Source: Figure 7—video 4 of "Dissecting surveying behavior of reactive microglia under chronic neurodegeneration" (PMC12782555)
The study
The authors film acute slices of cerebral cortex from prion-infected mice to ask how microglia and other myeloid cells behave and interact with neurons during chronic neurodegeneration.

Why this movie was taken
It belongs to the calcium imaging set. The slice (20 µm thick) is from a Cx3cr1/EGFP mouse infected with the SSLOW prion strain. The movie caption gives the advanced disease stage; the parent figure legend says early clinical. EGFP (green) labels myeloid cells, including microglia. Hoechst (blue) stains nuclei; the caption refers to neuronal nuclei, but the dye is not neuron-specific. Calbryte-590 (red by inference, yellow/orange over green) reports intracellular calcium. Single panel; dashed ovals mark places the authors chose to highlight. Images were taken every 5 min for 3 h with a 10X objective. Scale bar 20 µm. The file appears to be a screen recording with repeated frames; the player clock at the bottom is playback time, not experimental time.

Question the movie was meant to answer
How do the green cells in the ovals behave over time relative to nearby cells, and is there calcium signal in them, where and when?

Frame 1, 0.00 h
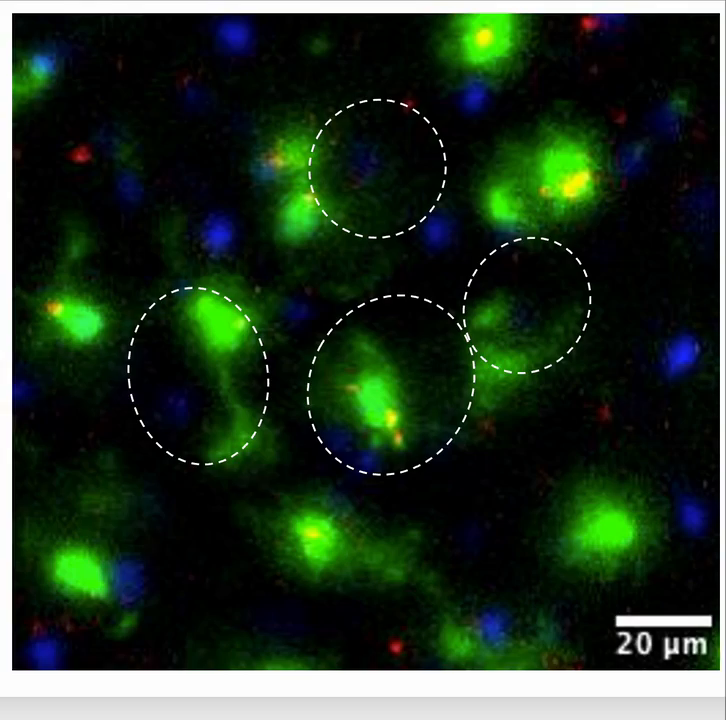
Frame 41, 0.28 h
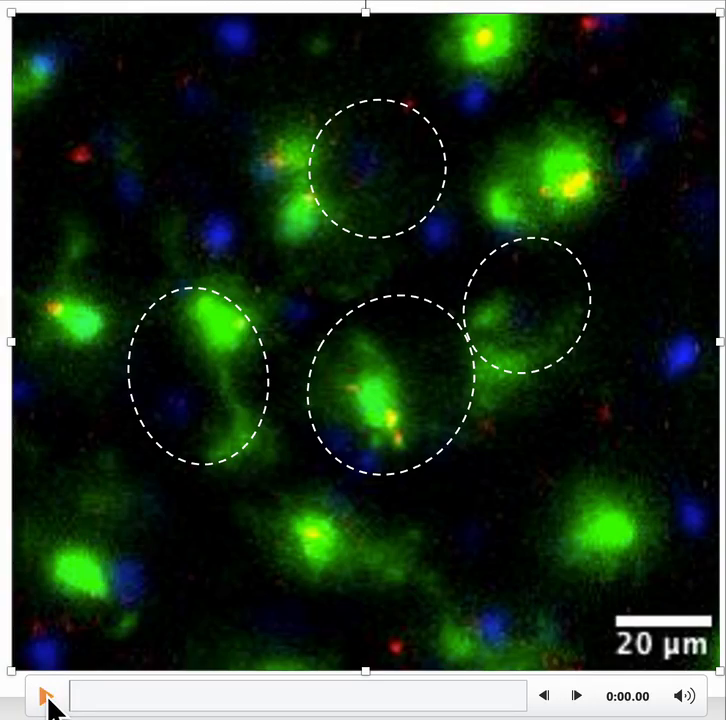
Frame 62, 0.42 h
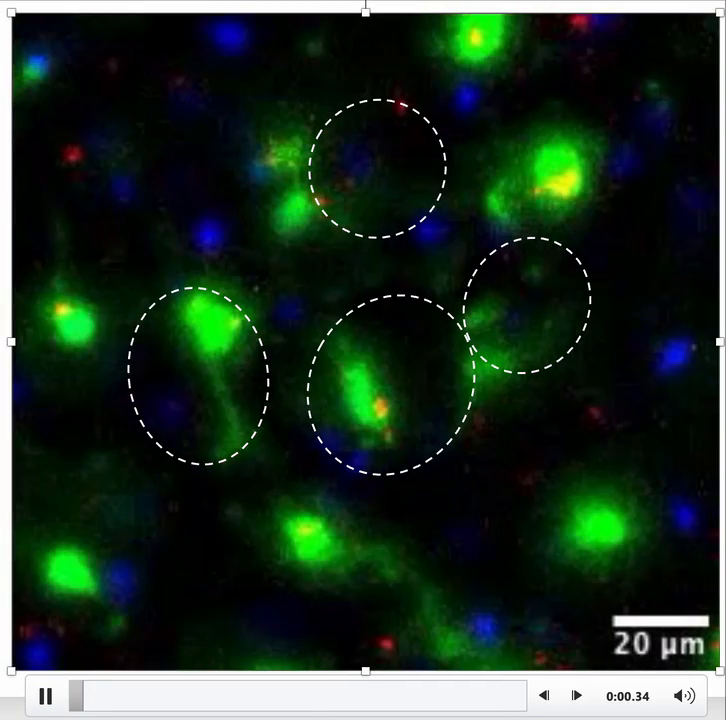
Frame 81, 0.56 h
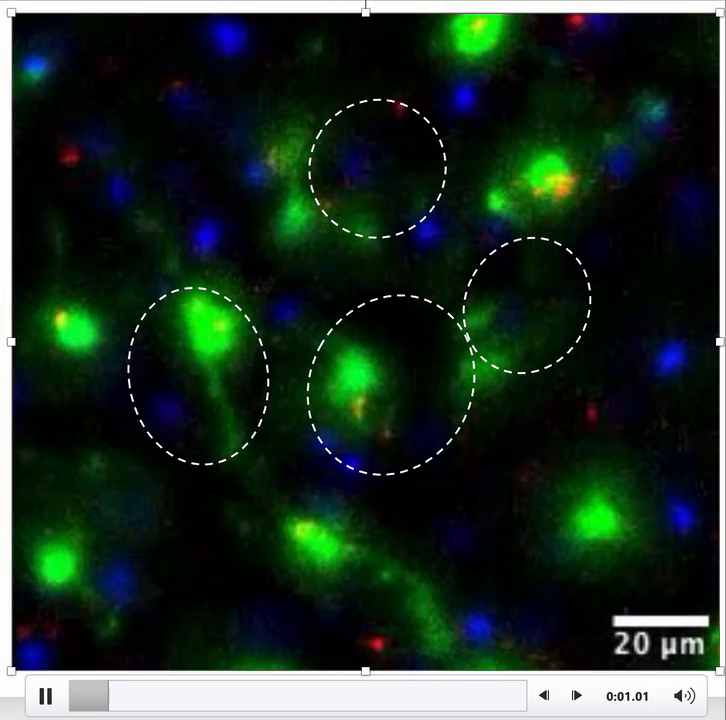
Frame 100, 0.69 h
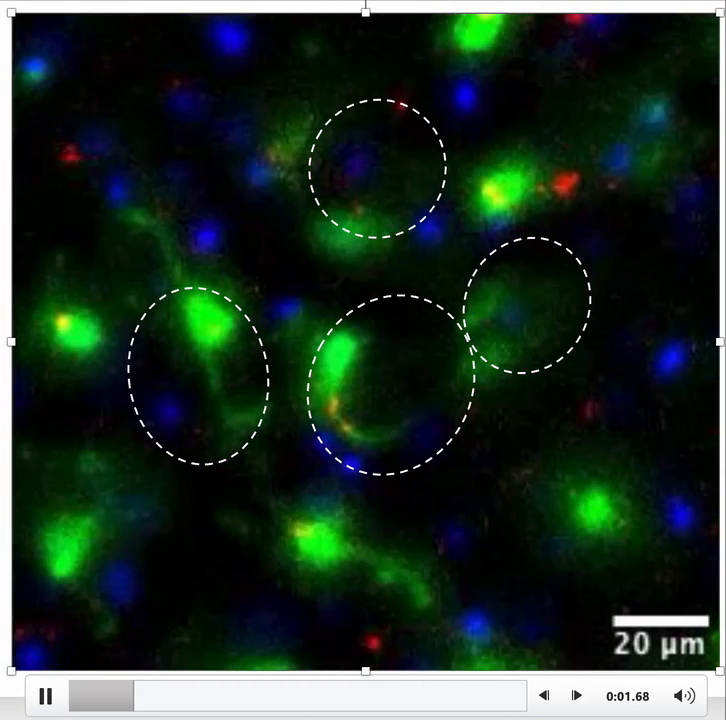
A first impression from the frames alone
The left cell may slide around one neighbour rather than leave for a new target. Frames: the body starts where the fainter nucleus later appears. The early stalk runs down the inner side of that region, the bulk moves about 23 µm to its lower side (frames 122-140), and from frame 237 an arm grows back up nearly the same inner contour until the cell cups the site it vacated. The notes read this as relocation followed by a switch of target. Inference: the stalk could already have followed the neighbour's surface, so translocation and cupping would be two phases of circling one cell. That would count apparent migration as prolonged inspection of one partner. Against this, the fainter nucleus is not visible early, so shared geometry is the main evidence.

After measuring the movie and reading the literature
Cell moves, then returns; circling unsupported
In one cell of one movie, a brain immune cell shifted its body along a straight extension and later reached back to cup a nucleus near the place it had left, but its path does not fit sliding around one neighbouring cell.

The decisive tests, the depth of stalk and arm and a soma label, cannot be run on this file. The in-plane test that can be run came out against the circling idea. All of this concerns one cell.

The movements described are largely real. The recording contains 37 images at 5-min steps. For the first 35 min the body sits over the place where a faint nucleus is later seen, 4 µm from it, with a stalk running downward. Between about 35 and 60 min the signal drains from the upper lobe into the lower one, leaving the centroid about 20 µm away. From about 95-110 min an arm grows upward and the bulk returns to within 8-10 µm, ending as a cup. The faint nucleus is not detectable at 60-80 min, though no green covers the site, and is clear from about 100 min. It probably came into focus or moved; this is inference.

A stalk following the neighbour's surface should run across the line from the nucleus and overlie the later cup. It points straight away, reaches 24 µm, and only 17% lies within 2 µm of the later arm. Drift of 2-3 µm changes little. Because a soma may be off-centre from its nucleus, the centre was moved up to 10 µm: the stalk stays within 41° of radial. The same test finds a visible case, the central cell: 84° and 91% overlap. No soma-sized circle fits the left stalk and arm well, and the best is on the wrong side of the arm.

Some results count against my own reading. The later arm's wrapping angle varies from 3° to 81° with the assumed centre. The cell's edge was at most about 11-14 µm from the nuclear centre, which a large soma could span. It may therefore have kept one partner while shifting position.

Circling was seen in 0 of 5 other movies by eye; return to a nucleus in 1 of 4 infected movies, the P2Y6-inhibitor slice. In the uninfected movie 0 of 24 tracked peaks moved 15 µm or more.

The source already reports process-led translocation, oscillation between somas and reversible envelopment, and Figure 8b shows a soma left and enveloped again. The left cell is best read as an ordinary example of that behaviour. The cause of its return is untested.

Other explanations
(a) Circling one neighbour, as proposed (about 7%; 0 of 1 cell fits). For: the cell starts and ends by the same site; 79% of stalk points lie near the best 13 µm circle. Against: near-radial stalk, poor overlap, unconstrained joint radius 47 µm. With radius capped at 13 µm the fit hits the cap, rms 1.9 against 0.8 µm for the central cell, and its centre (380,276) is on the opposite side of the arm from N.
(b) Same partner throughout without surface sliding: body first over or under the neighbour, then beside it, then cupping it (about 12%). For: an edge distance of 11-14 µm suits a large soma, and in Fig 8 video 2 the enveloped soma's nucleus is eccentric. Against: no sign of a soma early; the bulk moves 20 µm away. Not testable in this panel.
(c) Another nucleus came into focus after the site was vacated (about 5% as the sole account; likely a contributor to N's late appearance). For: mean blue rises 9 to 19; 6 of 42 nuclei more than doubled after 60-80 min, N among them. Against: the arm and bulk follow continuously from the same cell.
(d) Lateral drift making the apparent return: rejected. Residual drift at most 5 px against a 57-px return.

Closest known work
PMC12782555 (source, opened) is the nearest: Fig 8b already shows a cell leaving and re-enveloping a soma, under P2Y6 inhibitor, and Fig 4 shows process-led translocation. Left as new: only that 1 cell in a movie whose caption names no inhibitor also returns; a minor example. PMC13365027 (opened): mobile aged microglia in slices; ramified, no increase in neuronal envelopment. PMC11601909 (opened): partial envelopment of neurons in prion disease; passages read describe stained tissue, no time course of one cell. PMC6855094 (abstract only): mobile microglia in zebrafish tauopathy. Smolders 2017 is cited by the source for alternating process extension and soma translocation in embryonic microglia; not opened.

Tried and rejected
First registration locked onto the static ovals and scale bar; redone masked. Automatic backward tracking of faint nuclei jumped between peaks and was not used. Distance from N as loss of contact was rejected, because a 10-12 µm soma could bridge most of the gap. Circles with radius limits and drift offsets: no good soma-sized fit on N's side; raising the cap to 16 µm lowers the rms only to 1.6 µm. The central-arc control was traced by rays from inside the void, which favours round shapes, so its agreement is flattered. A first attempt at Fig 8 video 2 ran out of memory, rerun. Cannot be run here: the finding's own decisive tests, depth of stalk versus arm and a soma label.

